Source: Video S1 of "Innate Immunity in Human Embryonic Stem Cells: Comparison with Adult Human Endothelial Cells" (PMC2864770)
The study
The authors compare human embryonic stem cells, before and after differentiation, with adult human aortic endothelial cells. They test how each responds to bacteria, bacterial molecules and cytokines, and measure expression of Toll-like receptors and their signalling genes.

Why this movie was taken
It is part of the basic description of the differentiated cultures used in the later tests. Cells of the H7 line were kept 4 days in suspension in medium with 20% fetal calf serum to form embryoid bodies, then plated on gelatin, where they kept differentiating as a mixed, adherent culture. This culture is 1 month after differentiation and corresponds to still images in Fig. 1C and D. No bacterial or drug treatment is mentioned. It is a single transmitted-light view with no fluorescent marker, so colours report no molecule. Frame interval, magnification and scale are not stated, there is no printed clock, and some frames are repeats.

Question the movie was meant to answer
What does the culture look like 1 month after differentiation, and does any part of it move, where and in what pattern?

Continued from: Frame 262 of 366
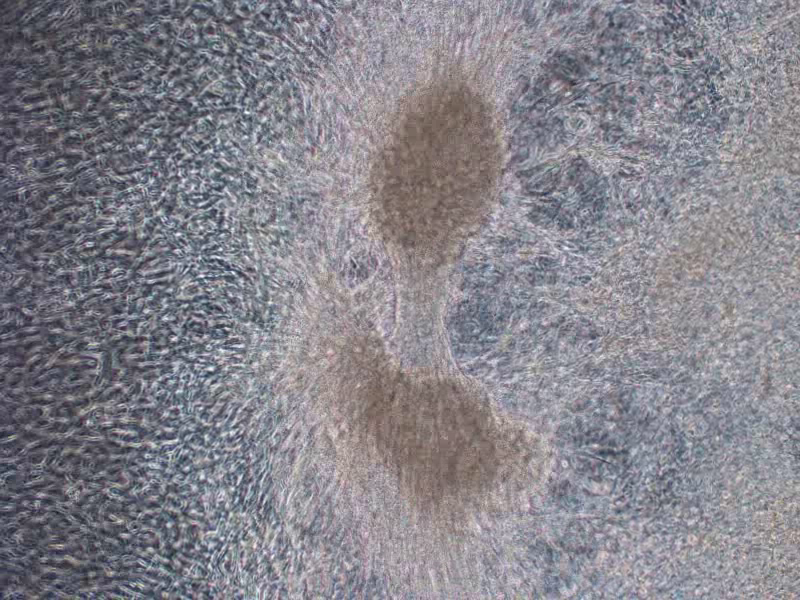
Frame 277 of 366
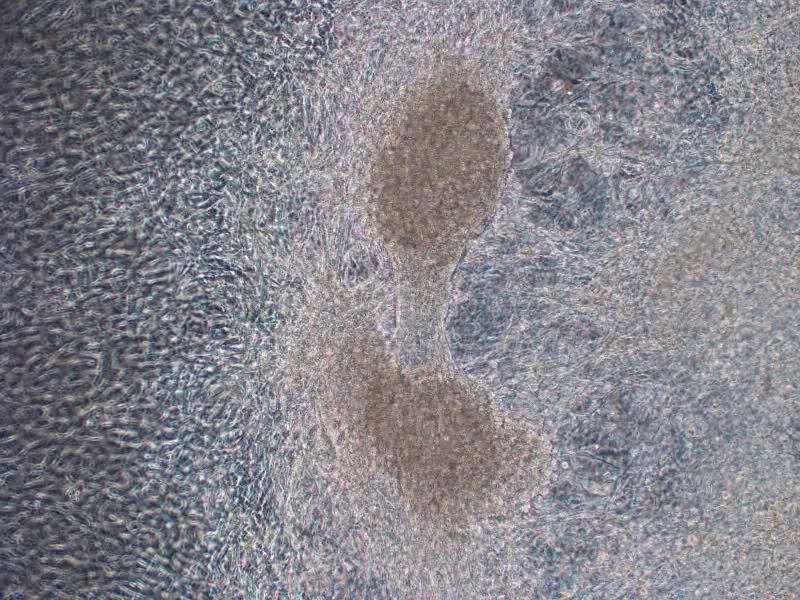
Both clusters finish releasing the eighth contraction and enter another rest. The upper cluster's free flank and its end away from the bridge move outward mainly in the first half of the interval; then the outlines almost stop while cell texture sharpens. The lower cluster also spreads and lightens along its outer margin. This fast-then-slow recoil again fits active force falling away before slower elastic settling. In cardiomyocytes, calcium removal would let cross-bridges detach, while stretched matrix and neighbouring cells restore length.

The outer ends recover outward while the bridge-side ends move little, the reverse of the shortening, which supports the bridge region as a firmer anchor. The bridge's upper shoulder widens again but its middle barely changes, so neighbouring tissue probably reshapes it. Distant sheet cells stay put. No ninth onset appears, as expected this early in the roughly 36-frame cycle.

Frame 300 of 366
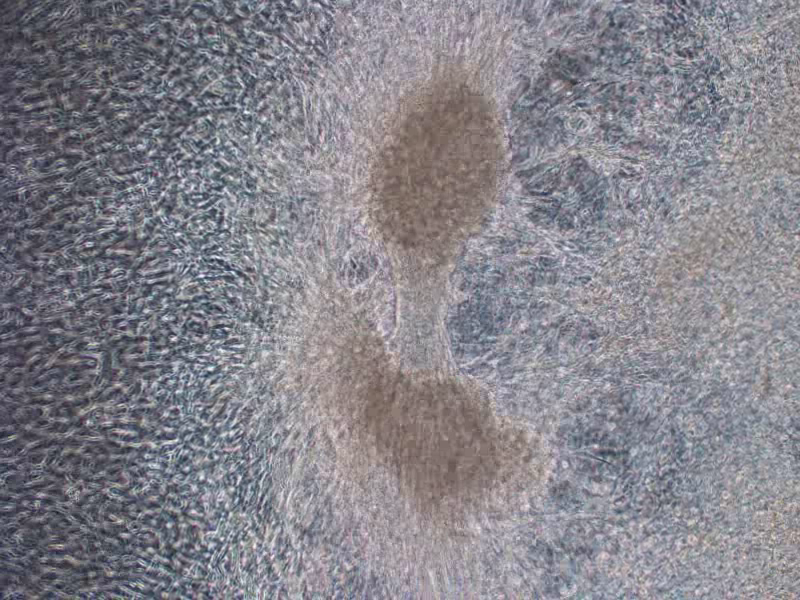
Both clusters finish their rest and fire a ninth contraction, and are now midway through releasing it. For about the first half of the interval, cell texture stays crisp and outlines hold. The grain and adjoining outgrowth then soften, and within a few frames both masses become darker and more compact, with the upper cluster's free flank and outer end drawn inward. After a brief hold, ending near frame 297, both lighten and the upper cluster's bridge shoulder widens; more than half of the shortening has been undone, though its free flank still lies inside the resting line.

The onset again falls about 36 frames after the last, so a stable pacemaker remains the best reading. In other work, human embryonic stem-cell-derived cardiomyocytes are electrically immature and often beat by themselves: weak inward-rectifier potassium current lets their resting potential drift, and funny current is a main contributor to their spontaneous beating [PMC3477113], with calcium cycling helping to reach threshold. That mechanism is probable here, but unmarked. Distant sheet cells stay still, so contractility remains local within this mixed culture.

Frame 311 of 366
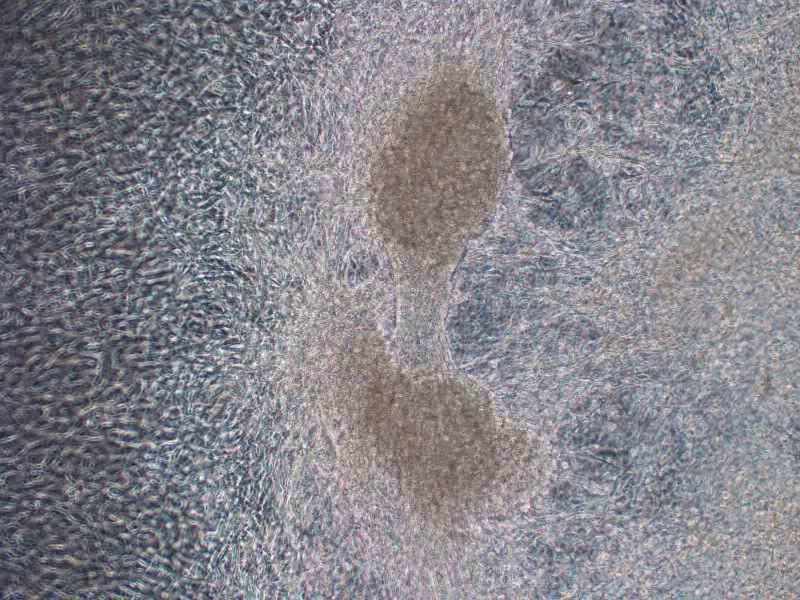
Both clusters complete most of what was left of their ninth relaxation, roughly the last third of the recoil, and settle toward rest. The upper cluster's free flank and its shoulder on the bridge ease outward, mostly in the first half of the interval. After that the outlines nearly hold, while the clusters and adjoining outgrowth regain crisp, granular texture. Recovery is therefore slower and longer than the shortening that preceded it, as expected when active force fades and elastic tissue restores length.

Neither mass shows a partial extra twitch as it settles. If these are cardiomyocytes, calcium is probably being returned to stores without spilling back out strongly enough to trigger an early beat, and sodium and calcium channels are recovering from inactivation. Transmitted light cannot show either process.

The bridge's upper edge shifts with the neighbouring cluster while its middle stays almost unchanged, again fitting passive reshaping. No tenth onset appears, as expected this early in the roughly 36-frame cycle.

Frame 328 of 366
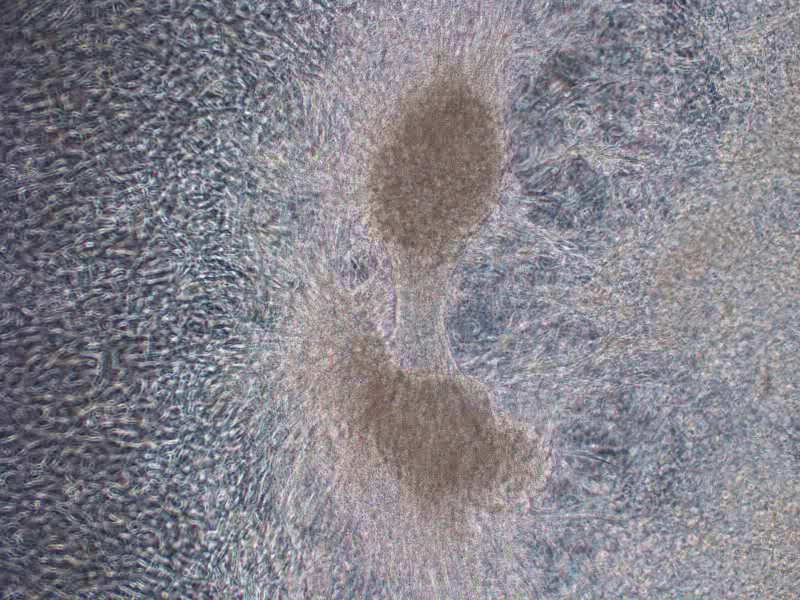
Both clusters rest through most of this interval, then fire a tenth contraction, counting the one under way at the start. Cell texture and outlines hold until the grain softens near frame 325. About three frames later both masses are darker and more compact, with the upper cluster's free flank and the lower cluster's outer margins drawn inward. No release is visible yet.

This onset again comes about 36 frames after the last, so the pacemaker shows no drift the movie can resolve. Widely separated parts of both masses shorten together, which suggests that excitation crosses the tissue faster than these views can follow. If these are cardiomyocytes, action potentials passing through gap junctions would trigger calcium release in many cells almost at once. Other self-exciting muscle cannot be excluded without markers or a time scale, although the regular, coordinated beat favours cardiac cells.

The bridge's upper shoulder narrows with its neighbouring cluster while its middle changes little, and distant sheet cells stay put, so contraction remains local.

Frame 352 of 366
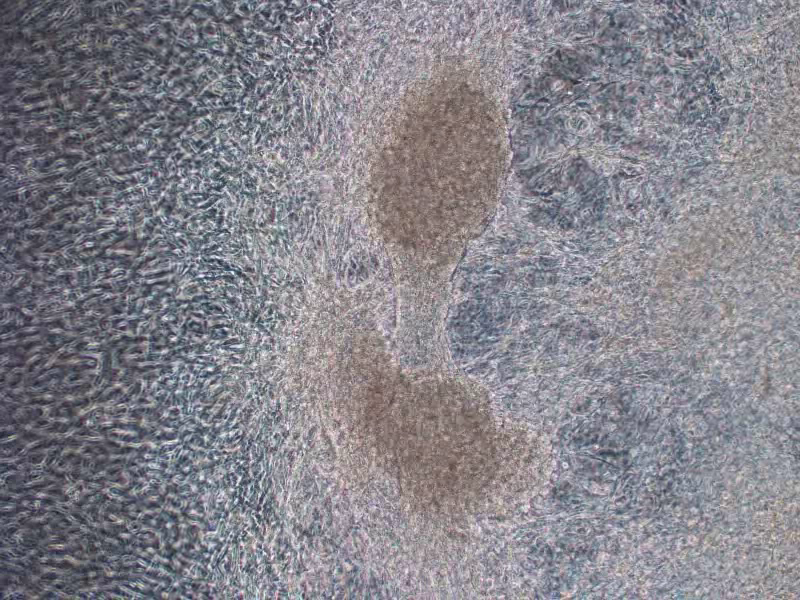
Both clusters complete their tenth contraction, hold it for several frames to about frame 333, then release it and return to rest. Recoil is concentrated between about frames 334 and 344: the upper cluster's free flank moves outward, the lower cluster spreads and lightens, and outlines then barely change as cell texture sharpens. If these are cardiomyocytes, calcium is being pumped away and cross-bridges are detaching, leaving a long interval before the next excitation.

The bridge's edge toward the free flank looks smooth and drawn out during the hold, then broader at its shoulder and slightly crinkled at rest. Passive tissue being tensed by the clusters, then slackening, would explain this, though video smoothing could contribute. The bridge's midline keeps its length within what the movie resolves, so any stretch is small or confined to that edge. No eleventh onset appears; the roughly 36-frame spacing puts it several frames ahead.

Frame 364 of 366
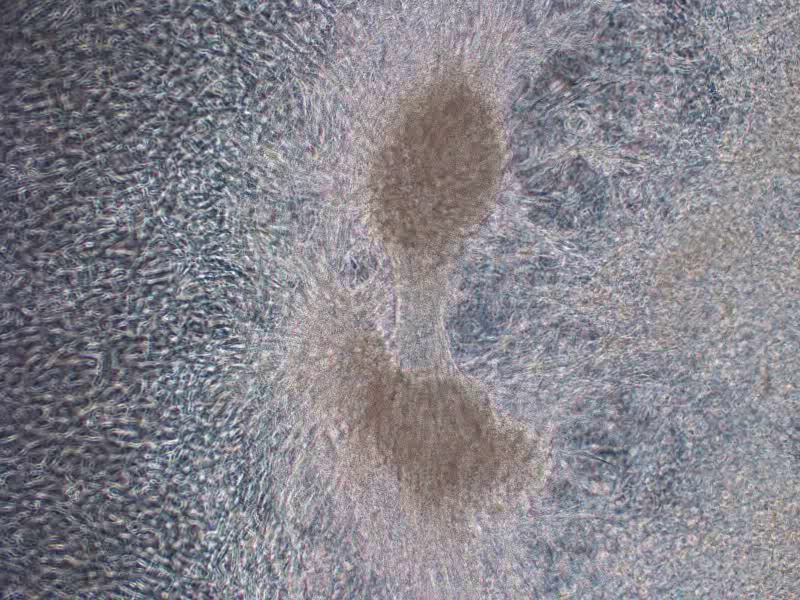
Both clusters rest until about frame 360, then fire an eleventh contraction, counting the one under way at the start. Their grain softens slightly by frame 362, and within two frames both masses are darker and more compact. The upper cluster's outer end and free flank draw inward, as do the lower cluster's outer margins. This onset again comes about 36 frames after the last, so the rhythm has held without visible slowing. This beat is still shortening, at about half to two-thirds of its usual extent, so its strength cannot be judged, but the completed beats before it were similarly strong. If these are cardiomyocytes, pacemaker depolarization reached threshold, and calcium release then engaged cross-bridges almost together across both masses.

The bridge's upper shoulder narrows and its crinkled edge smooths again, a second instance supporting passive tissue tensed by the clusters. Distant sheet cells stay put.

The movie thus shows local, rhythmic, coordinated beating of two joined masses within a mostly still, mixed outgrowth. Cardiac identity is probable but unmarked, and neither beat rate nor whether the bridge conducts excitation can be determined here.

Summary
Two multilayered cell masses, joined by a thinner bridge, beat within a mostly still outgrowth. The movie opens on a contracted state that relaxes over the first frames. Ten further contractions begin near frames 34, 71, 109, 144, 181, 219, 253, 288, 325 and 362, about 36 frames apart, and the last is still shortening when the movie ends. In each completed one, both masses quickly become darker and more compact, hold for about four to eight frames, recoil fast and then slowly, and rest at nearly the same outline. The masses are shortened for roughly a quarter to a third of each cycle, with no progressive weakening. Adjoining outgrowth is probably pulled passively, while distant sheet cells stay put. In stem-cell-derived cardiomyocytes, pacemaker depolarization triggers calcium release and cross-bridge shortening, gap junctions spread excitation, and calcium removal permits relaxation. That mechanism is probable here, but no marker shows calcium, voltage or cell identity.

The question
After a month the culture is a mixed adherent layer, with elongated, aligned cells on one side, uneven fibrous tissue on the other, and two dense joined masses between them. Part of it moves: both masses shorten together, repeatedly and regularly, drawing on their margins. Frames 1 and 42 show contraction; 33 and 277 show the broad form; the kymograph shows the rhythm in the upper mass. The movie answers appearance, place and pattern clearly. It answers only partly overall, because it cannot give beats per minute or prove cardiac identity, and because a new picture comes only every two or three frames, which limits how finely regularity can be judged.

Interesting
First, both masses contract with no delay longer than about two or three frames. Shared excitation, perhaps through the bridge, is likely but unproven; one mass could tug the other, or the surrounding layer could conduct. Fast calcium or voltage imaging, before and after cutting the bridge or blocking gap junctions, would separate these; blebbistatin would remove tugging.

Second, the outer ends move about three times as far as the bridge-side ends or more. The bridge's midline keeps its length while its upper end narrows, and its free edge smooths during contraction and crinkles at rest. The bridge may be a passive, tendon-like anchor. Confidence is moderate to low, since compression affects fine edges. Troponin and collagen staining with displacement mapping would test it.

Third, the interval stays near 36 frames, with no visible trend or extra beat, suggesting one dominant pacemaker. Confidence is moderate, because repeated or looped footage could mimic this. Longer time-stamped recordings, with ivabradine or ryanodine, could measure variability and test the contributions of funny current and calcium cycling.

